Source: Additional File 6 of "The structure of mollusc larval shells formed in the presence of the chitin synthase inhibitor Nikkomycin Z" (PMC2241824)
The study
The authors rear larvae of the marine mussel Mytilus galloprovincialis with or without NikkomycinZ, a competitive inhibitor of chitin synthase, and examine the larvae and their shells by video microscopy, polarized light microscopy and scanning electron microscopy.

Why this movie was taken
It belongs to a control series of untreated larvae filmed at successive ages (2, 5, 8, 12, 31 and 36 days after fertilization), documenting behaviour and shell development under the culture conditions. It shows live, unrestrained 5-day larvae without the drug, reared at 18°C in artificial seawater. Single panel, transmitted light, colour video camera, 32× phase objective on an inverted microscope; no fluorescent marker or stain, so colours do not report a label. Larvae move freely and may leave the field or focus. Larvae have a two-valved shell with a hinge and a ciliated velum; nothing is labelled in the frames. Frame interval, playback speed and scale are not given; about half the frames are duplicates. The exact culture vessel filmed is not stated.

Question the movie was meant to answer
What do untreated 5-day larvae look like, in body and shell shape, and how do they move?

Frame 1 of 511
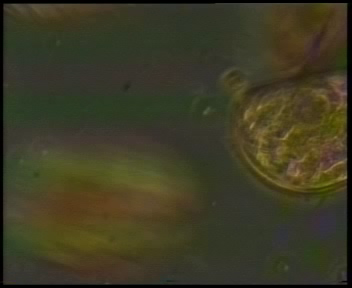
A five-day *Mytilus* veliger lives inside two thin calcified valves joined dorsally along a straight hinge. In bivalve larvae generally, the velum pushes out through the ventral gape, its cilia driving both swimming and food capture; retractor muscles pull it back in, and adductor muscle closes the valves. The mantle edge secretes aragonite within an organic matrix, and the study asks whether chitin is needed for that shell. These animals, with chitin synthase uninhibited, set the baseline for normal shape and movement.

The sharply focused larva has the D-shape expected at this age: one nearly straight side, probably the hinge, meets a smoothly curved margin whose fine double contour is the edge of the transparent shell. Soft tissue fills most of the valve and looks dense and granular; a rounded body near the straight side is probably stomach or digestive gland. No velum projects from the part of this larva in view, so it may be withdrawn, though part of the animal lies outside the field. A small round body sits at the corner of the shell, perhaps an adhering cell or particle. The neighbouring larvae are blurred, lying at other depths or possibly swimming; one frame cannot show which.

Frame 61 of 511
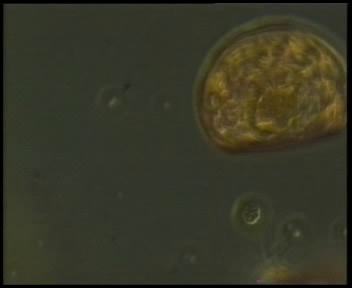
Swimming neighbours turn the D-shaped larva as they pass its hinge. Several of them show a fringe of velar cilia at the leading end, and they cross the field and leave while this larva stays in view on its side. It turns about 150 degrees in the plane of its valves, in two bouts. The first, about 45 degrees, comes while one sibling travels velum-first along its hinge. Rotation then almost stops while no larva lies beside it, and resumes, about 50 degrees within some ten frames, as a second sibling passes the same side before slowing. Both times the hinge side is carried in the passer's direction. The second passer keeps a visible gap, so moving water can probably turn the larva without contact. No velum shows beyond its shell, though hidden cilia within the gape could contribute.

The valves keep their D outline as the animal turns, showing a rigid shell. The rounded body keeps its place near the hinge, which strengthens its reading as stomach or digestive gland. The small round body at the shell corner comes away and sits free in the water, so it was probably a loose cell or particle.

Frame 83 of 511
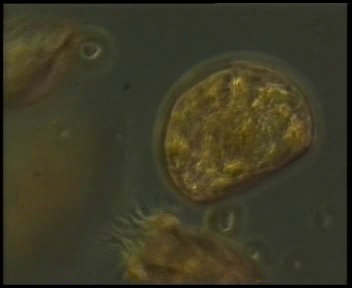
Two larvae now swim velum-first past the D-shaped animal, each with its ciliary fringe at the leading end. One passes its curved margin and moves away. The other slows beside its hinge side, where its long velar cilia become visible as separate tufts. In bivalve veligers such long preoral cilia are compound and provide most of the thrust. Seeing them separately could mean the beat has slowed or paused, though better focus would also sharpen them.

The D-shaped larva turns only slightly further, about 15 to 20 degrees. Its larger displacement is not swimming, because suspended particles shift with it, probably as the stage is moved. Its whole outline is now visible, and no velum projects anywhere, so it is probably withdrawn. A narrow clear rim separates soft tissue from the curved shell edge, consistent with retraction. These untreated siblings thus show both states, extended and swimming or withdrawn and nearly passive, so a stationary larva need not be impaired.

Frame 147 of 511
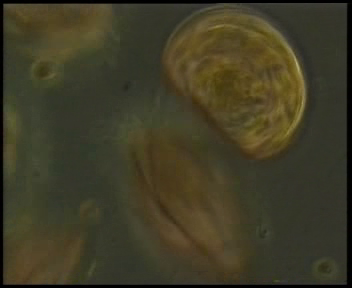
A swimming larva comes alongside the D-shaped animal's hinge, and its velum probably supplies the force that turns the withdrawn one. The D-shaped larva barely rotates at first. Once the swimmer lies against its straight side, it turns about 60 degrees in the plane of its valves, now in the opposite sense to before, with its hinge side again carried the way the swimmer heads. It stops as that swimmer slides away, then begins turning again as another approaches, about 70 degrees in all. That timing favours a push or current from a neighbour. No velum projects, although a fine hair stands from its curved margin for a frame or two, so a few cilia might reach through the gape and contribute.

The first swimmer keeps its velum extended through this contact, so touching a sibling does not visibly trigger withdrawal. Its long cilia fan out clearly at one moment and blur at others, probably through beating and motion. It also rolls, alternately showing a broad flank and a narrow edge with a seam between the valves; veligers commonly rotate as they swim. The edge-on larva nearest the hinge at the end is a different animal: it swam in from the opposite side while the first was still in view. The D-shaped shell keeps its outline throughout.

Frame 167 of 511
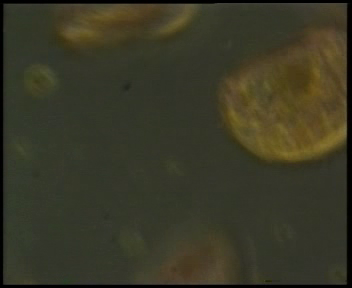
The second swimmer drags its withdrawn sibling around. As it travels velum-first along the hinge and away, the D-shaped larva turns about 100 degrees in the plane of its valves, fastest while the two lie side by side and hardly at all once the swimmer has gone. It also shifts away from the swimmer while nearby particles stay put, so this displacement is real. Its near side moves in the swimmer's direction of travel, so contact or water carried along by the body explains the turn better than backward ciliary wash. The quick stop is expected at this small scale, where viscosity damps coasting.

Another veliger, cilia splayed at its leading end, crosses toward the edge of the field without visibly retracting.

In the turning larva, a dense oval digestive mass beneath the hinge now has a clear outline, with fine strands beside it that could be retractor muscle or folded velar tissue. The final blurring affects particles too, so it is a focus change.

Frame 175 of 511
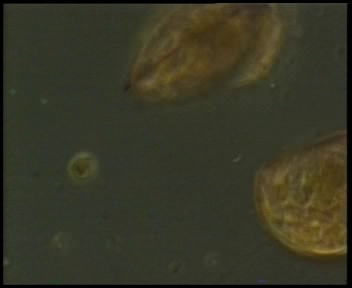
The D-shaped larva has stopped turning now that the swimmer beside it has gone. Its hinge keeps nearly the same angle throughout, which supports the earlier reading that the neighbour drove the rotation. Its apparent travel is not locomotion, because the nearby round cell-like body shifts with it, mostly in one quick jump as the stage moves. It remains a withdrawn, passive animal.

Sharper focus reveals its packing: below the dark digestive mass, looped, scalloped folds run across the body toward the mantle margin. These are probably folded velum, perhaps with retractor muscle, though gut or mantle folds could look similar. They keep their pattern, so no re-extension is visible.

The larva lying edge-on tilts further and shifts relative to its sibling, so it is really moving. The seam along its body probably marks where its two valves meet. Its cilia are not resolved, so velar beating is inferred. A blurred larva at another depth also moves on and leaves.

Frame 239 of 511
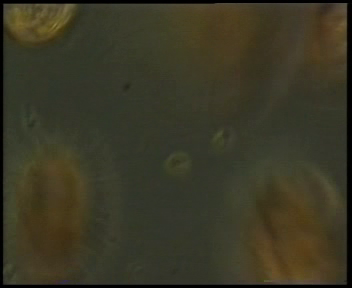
Swimming larvae hold the velum open while withdrawn siblings stay closed, so the control culture still contains both states. In the latest view, fine cilia radiate around the front and one flank of one larva. This wider halo suggests a ring-shaped velum seen partly from its face, whereas earlier larvae showed mainly a leading fringe. A second larva, its valve seam in view, has a pale zone at one end that is probably its velum, though its cilia are not resolved.

The D-shaped larva passes out of view as the stage moves and returns; a settled cluster of cells and round cells keep nearly the same layout beside it, so it is almost certainly the same animal. It still has a smooth double-contoured shell margin, an oval digestive mass near the hinge and no protruding velum. Its hinge has turned about 30 degrees while it was mostly unseen. It then turns roughly 30 degrees more in the same sense, mostly in a few frames after a blurred sibling appears nearby at another depth. Flow from that neighbour could be turning it, but no contact is visible and hidden cilia remain possible. Much of its shift across the field follows stage movement, so it is not evidence of swimming.

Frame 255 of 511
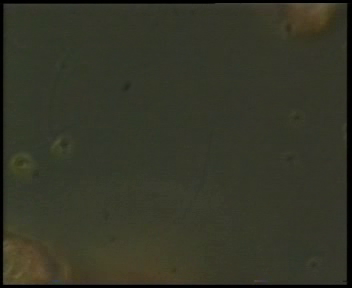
The larvae with open velums are swimming as independent units: each takes its own heading and leaves while small cells and particles around it stay almost still. After a stage shift carries the withdrawn D-shaped larva out of view, a larva with a valve seam, probably the one seen before, crosses between depths and exits. As it goes, the seam gives way to a broader striated flank, so it rolls about its long axis. That fits the spiral swimming known in other veligers, where an asymmetric ciliary thrust turns the body as it advances. Its rounded, shell-covered end trails, and a pale lobe at the leading end is probably velum, but motion and defocus hide the cilia.

A deeper or shallower sibling swims the other way and leaves. Another enters at the edge, its granular tissue bordered by a clear rim, probably the transparent shell margin. Whether its velum is extended cannot be told.

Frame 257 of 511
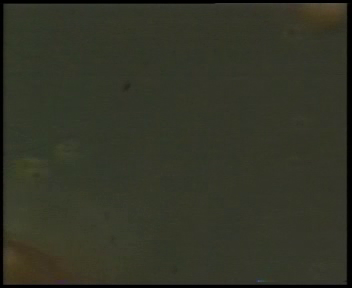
The swimming larva at the edge keeps moving on its own: the gap widens between it and the small round cell that lay against its outline, so its slide out of view cannot be only stage or focus drift. Its velum is not visible, so ciliary propulsion is inferred from earlier views. A second blurred larva beside the newly entered one also fades from view, probably by swimming out of the field or to another depth, although defocus alone could hide it.

The newly entered larva shows no clear behaviour. It loses its granular texture and clear shell rim just as the free cells lose their sharp outlines and streak, so this is focus and stage movement rather than retraction or tissue change. The paired small cells keep their spacing and shift together, with no sign of swimming or of being drawn toward a larva. They may be food microalgae, but no feeding is seen.

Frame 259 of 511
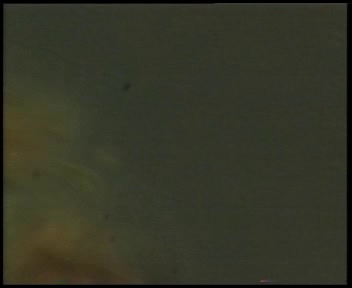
No larval behaviour can be separated from a sideways shift of the whole field here. The two small free cells move together in one direction, keeping roughly their spacing, while the larva at the opposite edge leaves and the one with the rounded outline comes further in, all the same way. That common motion points to the stage rather than to ciliary swimming.

A second larva-sized blurred body then appears beside the first. It may simply have been carried into the field, though it could also be swimming. Neither body shows a resolved velum, valve seam or shell rim, so whether they are extended or withdrawn is unknown. The curved streaks between them lie where the free cells are travelling, so they are probably cells smeared by the shift rather than velar cilia or a feeding current. The departing larva's final exit also fits this shift, so it adds no support to the earlier reading of independent swimming.

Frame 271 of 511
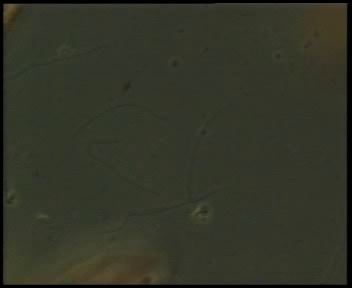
The larvae are swimming under their own power above a surface on which small cells and debris lie. From early in this stretch those particles hold their positions, so stage movement no longer explains the larvae's travel. Two blurred larvae cross and overlap, then separate. One turns edge-on, its dark seam probably the line where the two valves meet, and that seam tilts before the larva slides mostly out of view. Others pass at the margins on separate headings. Velar cilia probably drive this, but none are resolved because the swimmers are out of the focal plane.

The fine curved lines that sharpen along with the particles do not bend or drift as larvae pass, so they are probably scratches on the vessel wall or attached threads, not beating cilia. A granular larva at the edge is sharper and shifts only slightly, so it may be resting near that surface. The swimmers thus use the water column while some siblings probably settle.

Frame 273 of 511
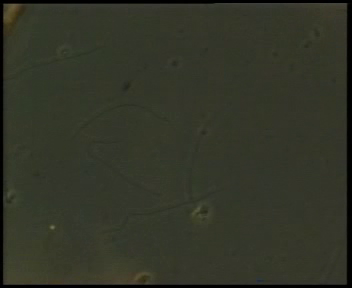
Two larvae swim out of view on separate headings, one beyond the far corner and the other past the near edge, while the particles on the surface below keep their places. The larvae are therefore moving themselves, probably by velar beating, although they are too defocused to show cilia. The small dark body that overlapped the nearer larva stays put when it leaves, so it lies on the surface and is not part of the animal.

One small particle behaves differently from the settled ones. It first looks elongated, then swings to a new angle and ends as a compact spot, drifting slightly toward the departing larva. It is probably a loose, flattened or rod-like particle tumbling in water the larva has stirred, though a motile microbe could do the same. The curved lines do not respond, which again argues against cilia. The granular larva at the opposite edge barely moves, consistent with resting near the surface.

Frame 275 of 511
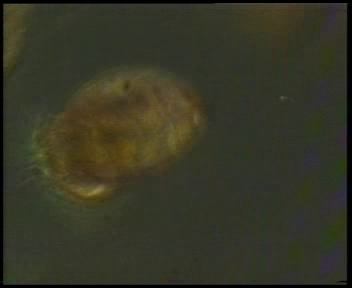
A swimming veliger with its velum fully extended now fills the view, and its body shows two parts: a smooth, rounded shell-covered end and a broad velar lobe bulging out beyond the valve margin. Long cilia radiate from that lobe and are partly resolved as separate strands, so the mouth-side end probably leads. A bright crescent on one side of the lobe is probably light refracted at the velar rim or shell edge.

The larva first appears streaked along its length, with a dark lengthwise band and a notched rear end that fit two valves seen nearly edge-on. It then presents a rounder flank, consistent with rolling about its long axis, although motion blur exaggerates the change. Its arrival was not seen: the surface cells vanish in a single frame and the start-of-recording colour fault returns, so this is probably a new take. The change from sparse, passing larvae to a clear swimmer is therefore no change in behaviour.

The dark speck over its shell was already at that spot before the larva appeared, so it is probably dirt in the optics and not an eyespot, which bivalve larvae form only as late veligers or early pediveligers (PMC10982516).

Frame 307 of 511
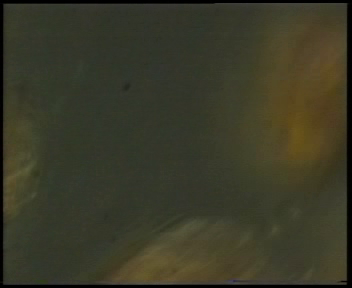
The veliger with the extended velum swims off velum-first: its ciliated lobe leaves the field ahead of its rounded shell end, which confirms the heading inferred earlier. Oblique streaks across its flank as it goes are probably shell or soft tissue smeared by motion and a changing view, so they hint at rolling without proving it.

Its siblings then pass one after another, mostly at other depths. One blurred larva advances with a paler, hazy end in front, probably its velum, and another crosses nearby. The field nearly empties, then larvae enter from several sides, one of them with a striated flank along the near edge. No velar cilia are clearly resolved in these newcomers, and the bright flecks beside that larva could be particles.

A small round cell also drifts and looks elongated at one point, perhaps carried in stirred water, though stage and focus movement could contribute. The dark speck stays fixed throughout, confirming that it is not part of any larva.

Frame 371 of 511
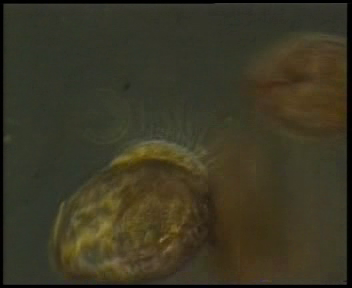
The swimming veligers roll as they travel and keep their velums extended at close quarters. Early on, one larva with a pale ciliated cap shows first its valve seam, then a broad oval flank, then a seam again within about ten frames, and leaves while free cells hold still, so its rolling is real. Later two larvae appear with cilia fanned from their ends. The one at the near edge comes further in velum-first and turns from a narrow end view to its broad flank, consistent with rolling, although stage and focus shifts contribute.

In this larva the velum bulges as a shallow cap through the gape, just beyond the dark shell margin, with long, nearly parallel cilia reaching roughly a quarter of the shell's length. Their separate strands fit the compound cilia suggested earlier. A large granular, rounded mass inside is probably stomach and digestive gland, beside paler, patchy tissue I cannot identify. A sibling nearby shows a notched seam, probably where its valves meet. Small cells lie close to the cilia, but no capture is visible.

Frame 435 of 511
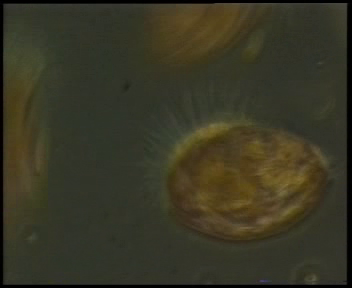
The swimming veliger keeps its velum extended and turns and rolls at the same time. Followed through the interval, its shell's long axis swings steadily through about 195 degrees in one direction, without a visible reversal. Its ciliated face sweeps further, roughly 300 degrees, because the larva also rolls and brings the velum from one side of that axis to the other. A sibling touches it only briefly, so its own cilia are probably the driver, unlike the withdrawn larva dragged around earlier. Stronger effective thrust on one side of the velum would produce this, though a nearby surface could bias the path too.

In rolling, the larva goes from a narrow, pointed view to a broad D-shaped flank and back to an almond shape. Turning combined with rolling fits a tight helical course. Much of its displacement follows the stage; against a refractile particle, it briefly advances velum-first.

The broad view places the velum opposite the straighter side, as expected if that side is the hinge. Its long cilia stay splayed as separate strands, but their beat cannot be resolved.

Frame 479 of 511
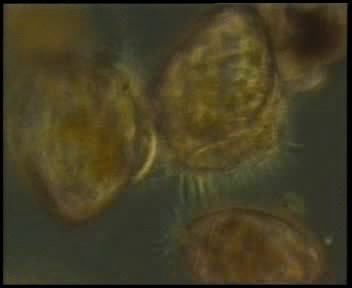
The veliger that had been circling now swims ahead velum-first. Against a refractile particle that hardly moves, its ciliated cap advances in front as the body opens from an almond outline to a broad D-shaped flank, consistent with continued rolling. Its pointed, shell-covered end then trails as it approaches the edge, though blur and crowding prevent following it securely afterward.

Several siblings then crowd in at different depths with velums extended. In one, cilia fan from a smooth, double-contoured arc beyond the granular body, probably the velar rim that bears them, although the shell margin may form one contour. Another has a broad velum bulging past its valve edge, with cilia grouped into thick strands, supporting the compound-cilia reading. It lies close to two neighbours without visibly withdrawing, so crowding alone does not make these larvae close. Independent swimming probably brings them together, but stage and focus changes could contribute, so this is not evidence of attraction.

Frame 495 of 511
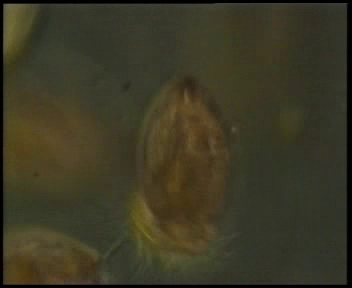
The veligers separate by swimming and rolling with their velums still extended, so even tight crowding did not make them close up. The larva with thick ciliary strands, if followed correctly, turns from a broad flank to a narrow almond and swings its axis about 45 degrees. It then passes a small round cell velum-first by roughly half a body length. The cell shifts the opposite way, so stage movement alone cannot explain this, although both also change depth. Rolling while turning again fits helical swimming driven by unequal ciliary thrust. Its cilia disappear briefly and then fan out again while the velar lobe still protrudes, so defocus is likelier than withdrawal.

One neighbour also rolls, bringing the seam between its valves into view. In another, the inner arc continues into the shell outline and the outer arc lies beyond it with cilia nearby. This supports the reading of valve margin plus velar rim, although the second valve's edge could look similar.

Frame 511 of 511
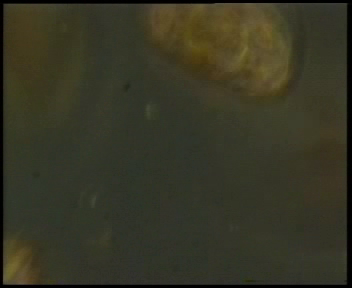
The veligers keep swimming to the end of the recording, driven probably by velar cilia. The larva followed earlier passes a small refractile particle velum-first by more than half its body length, while its axis tilts about 20 to 25 degrees. Cilia still fan from its leading end until that end leaves the field, so no withdrawal is seen; some of its later slide follows a stage shift shared with the particles.

A second larva enters on a nearly opposite heading, with a hazy fringe in front that is probably its velum, out of focus. It moves well beyond the particles' shift, so it is swimming. As it sharpens, its granular tissue appears beside a straighter trailing edge, probably the hinge, which fits the velum emerging opposite it. A third larva's valve seam swings from oblique to nearly lengthwise in view, consistent with turning and rolling.

These untreated larvae thus swim independently within intact two-valved shells, though others earlier stayed withdrawn.

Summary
Five-day mussel veligers swim with a ciliated velum pushed out between two rigid valves, and can also lie withdrawn inside them. Early on (frames 1–175), one D-shaped larva stays closed, with dense tissue and a probable digestive mass near its hinge. It turns in the plane of its valves in bouts, mostly when a swimmer passes its hinge: one sense with two passers (1–31), the opposite sense with two others (95–163), and little once they have gone (13–21, 133–143, 163–175). The same animal, almost certainly, is still closed at 229. From 239 to 273 other larvae travel on separate headings, though around frame 259 stage movement hides behaviour. A probable new take starts at 274, so the extended larvae that dominate afterwards do not show a change in behaviour. One leaves velum-first (by 307), another rolls from seam to flank to seam (317–327), and another shows its velum bulging past the shell margin with long cilia (371). That larva then turns its long axis through about 195 degrees while rolling (371–435), and crowded siblings keep their velums out (479–495). Larvae are still swimming at 511. Ciliary beating probably drives this, but individual strokes are never resolved.

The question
Untreated 5-day larvae have intact, transparent, two-valved D-shaped shells with a nearly straight probable hinge and a curved, double-contoured margin (frames 1, 175). Granular tissue and a probable digestive mass fill the interior, and the velum emerges opposite the hinge as a ciliated cap (371, 435). They swim velum-first, turning and rolling (275–327, 371–511); some stay withdrawn and nearly passive (1–229). The movie answers the question partly: general form and swimming style are clear, but without a scale or frame interval, size, speed and beat frequency cannot be measured. Blur, stage shifts, a probable break between takes and uncertain identities also prevent counting active larvae, and the movie alone cannot show a drug effect.

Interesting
Passing swimmers turn a withdrawn sibling (frames 1–31, 95–163). Four passes give four bouts, each carrying the hinge side in the passer's direction and ending as it leaves; one passer kept a visible gap. Contact or dragged water therefore probably moves closed larvae; I am fairly confident. Tracer beads and high-speed imaging, with closed larvae filmed alone, would separate this from hidden cilia.

Extended larvae keep their velums out despite contact and crowding (95–147, 479–495). Touch by siblings may fall below the withdrawal threshold, or larvae may adapt to it. I am confident that no withdrawal is visible, less so of the cause. Calibrated touches with a fine probe to velum and shell, at different larval densities, would test this.

One larva turns its long axis through about 195 degrees while rolling (371–435), which could reflect unequal velar thrust and a tight helix. I am moderately sure, because the turn is seen in projection and a nearby surface could bias the path. Three-dimensional tracking far from walls, with beat imaging on both velar sides, would decide.

